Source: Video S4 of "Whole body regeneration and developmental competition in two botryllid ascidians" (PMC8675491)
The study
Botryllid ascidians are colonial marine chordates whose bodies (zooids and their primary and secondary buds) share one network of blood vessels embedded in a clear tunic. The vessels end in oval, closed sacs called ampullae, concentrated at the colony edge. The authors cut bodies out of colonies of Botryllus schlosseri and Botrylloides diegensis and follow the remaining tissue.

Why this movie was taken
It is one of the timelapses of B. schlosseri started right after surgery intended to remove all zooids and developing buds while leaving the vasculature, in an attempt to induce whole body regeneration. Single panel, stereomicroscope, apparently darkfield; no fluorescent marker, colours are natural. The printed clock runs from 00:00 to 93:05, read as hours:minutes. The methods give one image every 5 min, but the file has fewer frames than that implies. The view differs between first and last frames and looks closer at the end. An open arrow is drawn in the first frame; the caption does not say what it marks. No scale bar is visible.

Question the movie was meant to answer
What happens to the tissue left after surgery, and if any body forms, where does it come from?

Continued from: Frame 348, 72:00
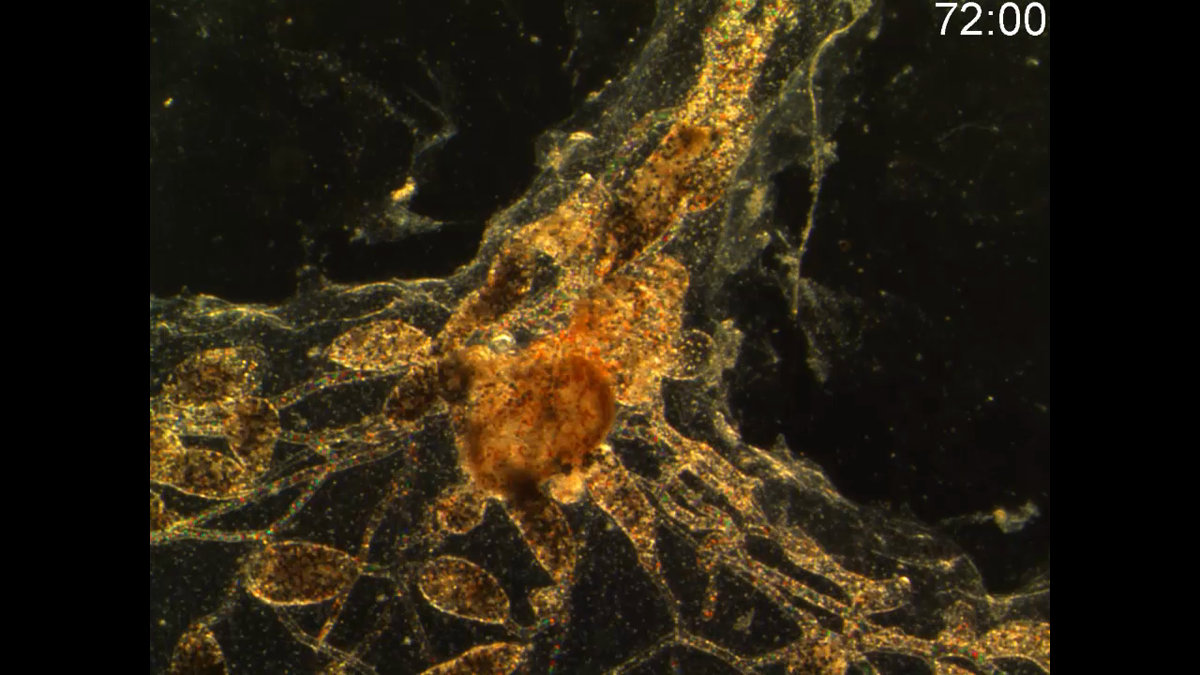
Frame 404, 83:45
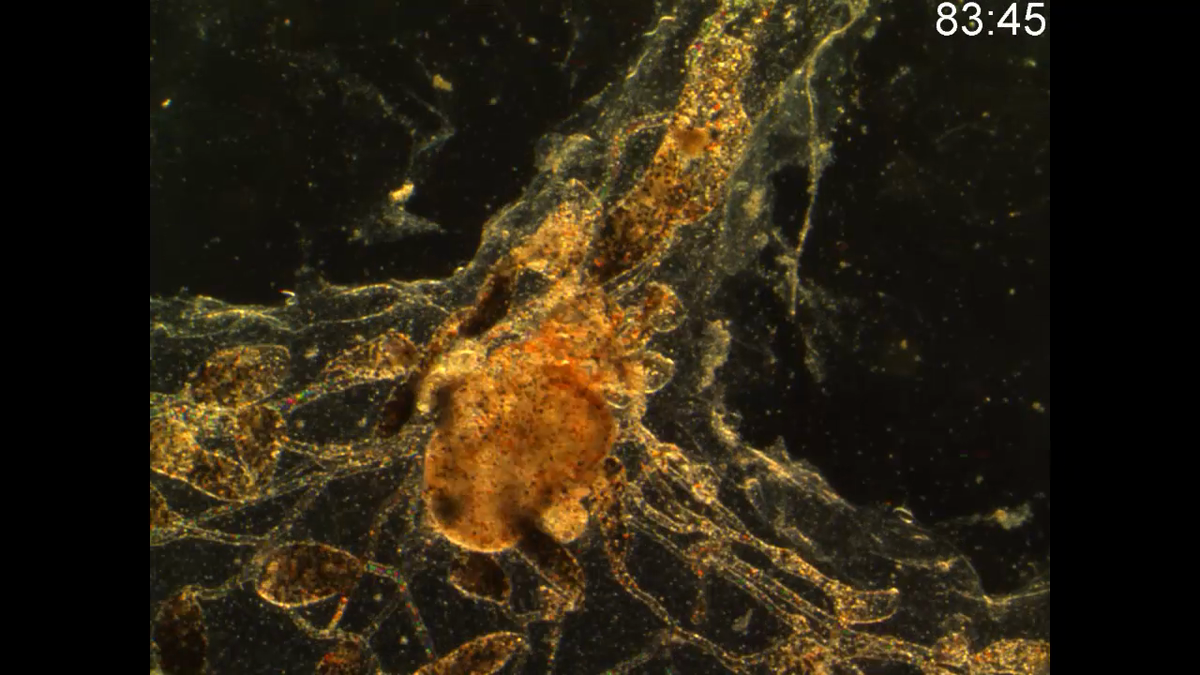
The bridge mass keeps growing as a coherent body, while some of the vasculature around it shrinks. Its free end advances steadily out from the bridge among the ampullae, by about half of the body's width at 60:20 over these twelve hours, and it ends about a quarter wider and a third longer, with a smooth, rounded outline. It goes on flipping abruptly between full and drawn in throughout, and the advance of the free end is hardly disturbed by these contractions, so swelling alone does not explain the gain. This favours growth of an escaped bud or small zooid over a blood-filled vessel.

The pale lobe beside the bold rim also enlarges and stays at the body's edge as that edge advances, which fits a bud on the body wall, though an attached ampulla remains possible. On the opposite, bridge-facing side the small pale crescent grows into a second rounded lobe with another below it. Pale lobes on both flanks of one body recall the buds that a botryllid body forms from its peribranchial walls, but this is only a resemblance.

Beside the body, a broad granular vascular clump breaks into small rounded lobes, a nearby ampulla becomes smaller and darker, and several vessels thin. The body may be drawing on their blood and stored material, or they may simply be contracting and regressing. I see no definite siphon or gill slits.

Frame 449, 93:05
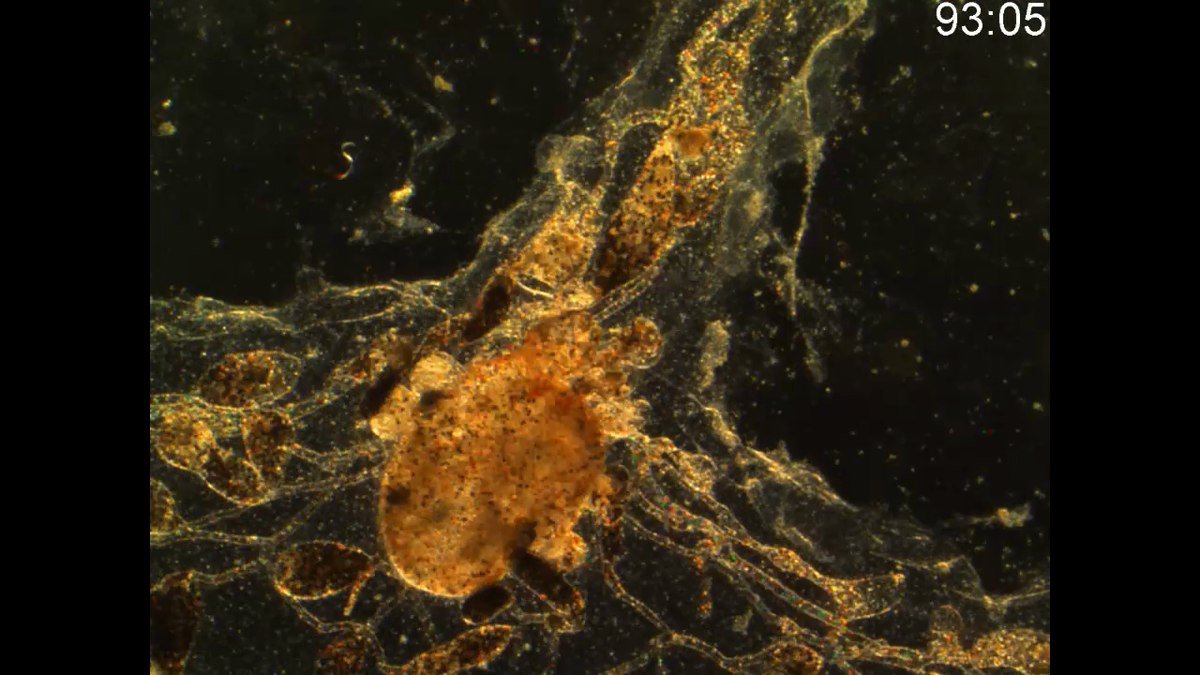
The bridge body's free end keeps advancing at a similar pace to the end, while the body still switches abruptly between drawn in and full; it stays mostly drawn in until about 87:00, holds full for roughly an hour and a half, then alternates again. It finishes roughly a sixth wider than at 83:45. Sustained outward growth of a smooth-walled, contractile body supports a bud or zooid that escaped surgery over a passively filled vessel.

On its bridge-facing side the pale lobe becomes a clear, rounded sac, now comparable in size to the one on the opposite flank, which stops enlarging. A pair of sacs on opposite flanks is what the next generation of buds on a botryllid body would look like, but body-wall lobes or attached ampullae cannot be ruled out.

Meanwhile the bridge's elongated sac narrows, and several ampullae beside the body shrink or darken. This is consistent with blood and resources moving to the body, but vessels also narrow and lose their ampullae in the study's companion film with no body present, so independent regression is at least as likely.

No siphon, gill slits or heartbeat is resolved. The vasculature survived and remodelled, and this view shows no second body arising from vessels. Since the body can be traced, across the change of view, to the scrap at the arrowed rim, an overlooked bud is its most probable source.

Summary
Blood vessels and their blind-ended ampullae form a living tissue shared by the colony, and here they outlive the zooids that supplied its heartbeat. After surgery they withdrew from the tunic edge and condensed (from the first hours to about 15:20), then reversed and spread back, reaching much of the margin by 34:40. The tunic stayed nearly still, so the vessels were moving within it, probably by contraction, blood pressure and crawling tips. Between 34:40 and 60:10, ampullae bent along the margin, stalks opened into meshes, and vessels aligned around the ring; none crossed the wound. The study's companion film of vasculature without buds shows the same retraction, return and bundling, so none of this needs a body.

Meanwhile the pigmented scrap at the arrowed rim rounded into a ball with a pale lobe by about 05:00, crept along the rim onto the bridge (23:00–41:00) and grew into two joined, smooth-edged bodies (by 46:25). The closer view, from 60:20, almost certainly shows the trailing one. It flipped abruptly between full and drawn in, and grew steadily until 93:05 into a large, smooth body with pale lobes on both flanks. This is most likely a missed bud growing into a small zooid on the surviving circulation.

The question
Largely answered. The remnant survives and remodels its vasculature (00:00, 34:40, 58:05), and one body forms. It does not appear among the vessels: it can be followed from the arrowed scrap, present at the cut rim at 00:00, through its migration (11:20, 34:40) to the bridge (58:05), and by shared landmarks, though not perfectly, into the close view (60:20 to 93:05). An overlooked bud therefore fits much better than vascular origin, and the arrow probably marks it. In another film of the same study, secondary buds left by surgery migrate toward the vasculature. The first frames cannot show that the scrap was bud tissue, cells from the vessels could have contributed, and without resolved siphons, gill slits or heartbeat its identity as a zooid remains inferred.

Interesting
First, the scrap travels (00:00–41:00), moving toward the bridge while neighbouring vessels retract and return, and slows where vessels converge. The movement is clear; whether it crawls, is towed by a vessel or is carried by the tunic is not. Labelling its epithelium and cutting nearby vessels would test this.

Second, the body flips between full and drawn in within one frame interval while its free end advances steadily (60:20–93:05). Body-wall contraction is the likeliest cause, since neighbouring vessels stay sharp and still. Two pigmented patches on a flank also switch together (58:05–60:10), perhaps through shared pressure or contraction. Faster imaging would give the rhythm and could detect a heartbeat.

Third, ampullae and vessels beside the body shrink or darken as it enlarges (72:00–93:05). They may be giving up blood and stored material to it, but vessels also thin without a body, so confidence is low. Labelling blood cells in these ampullae, or removing the body and watching whether they still shrink, would test this.

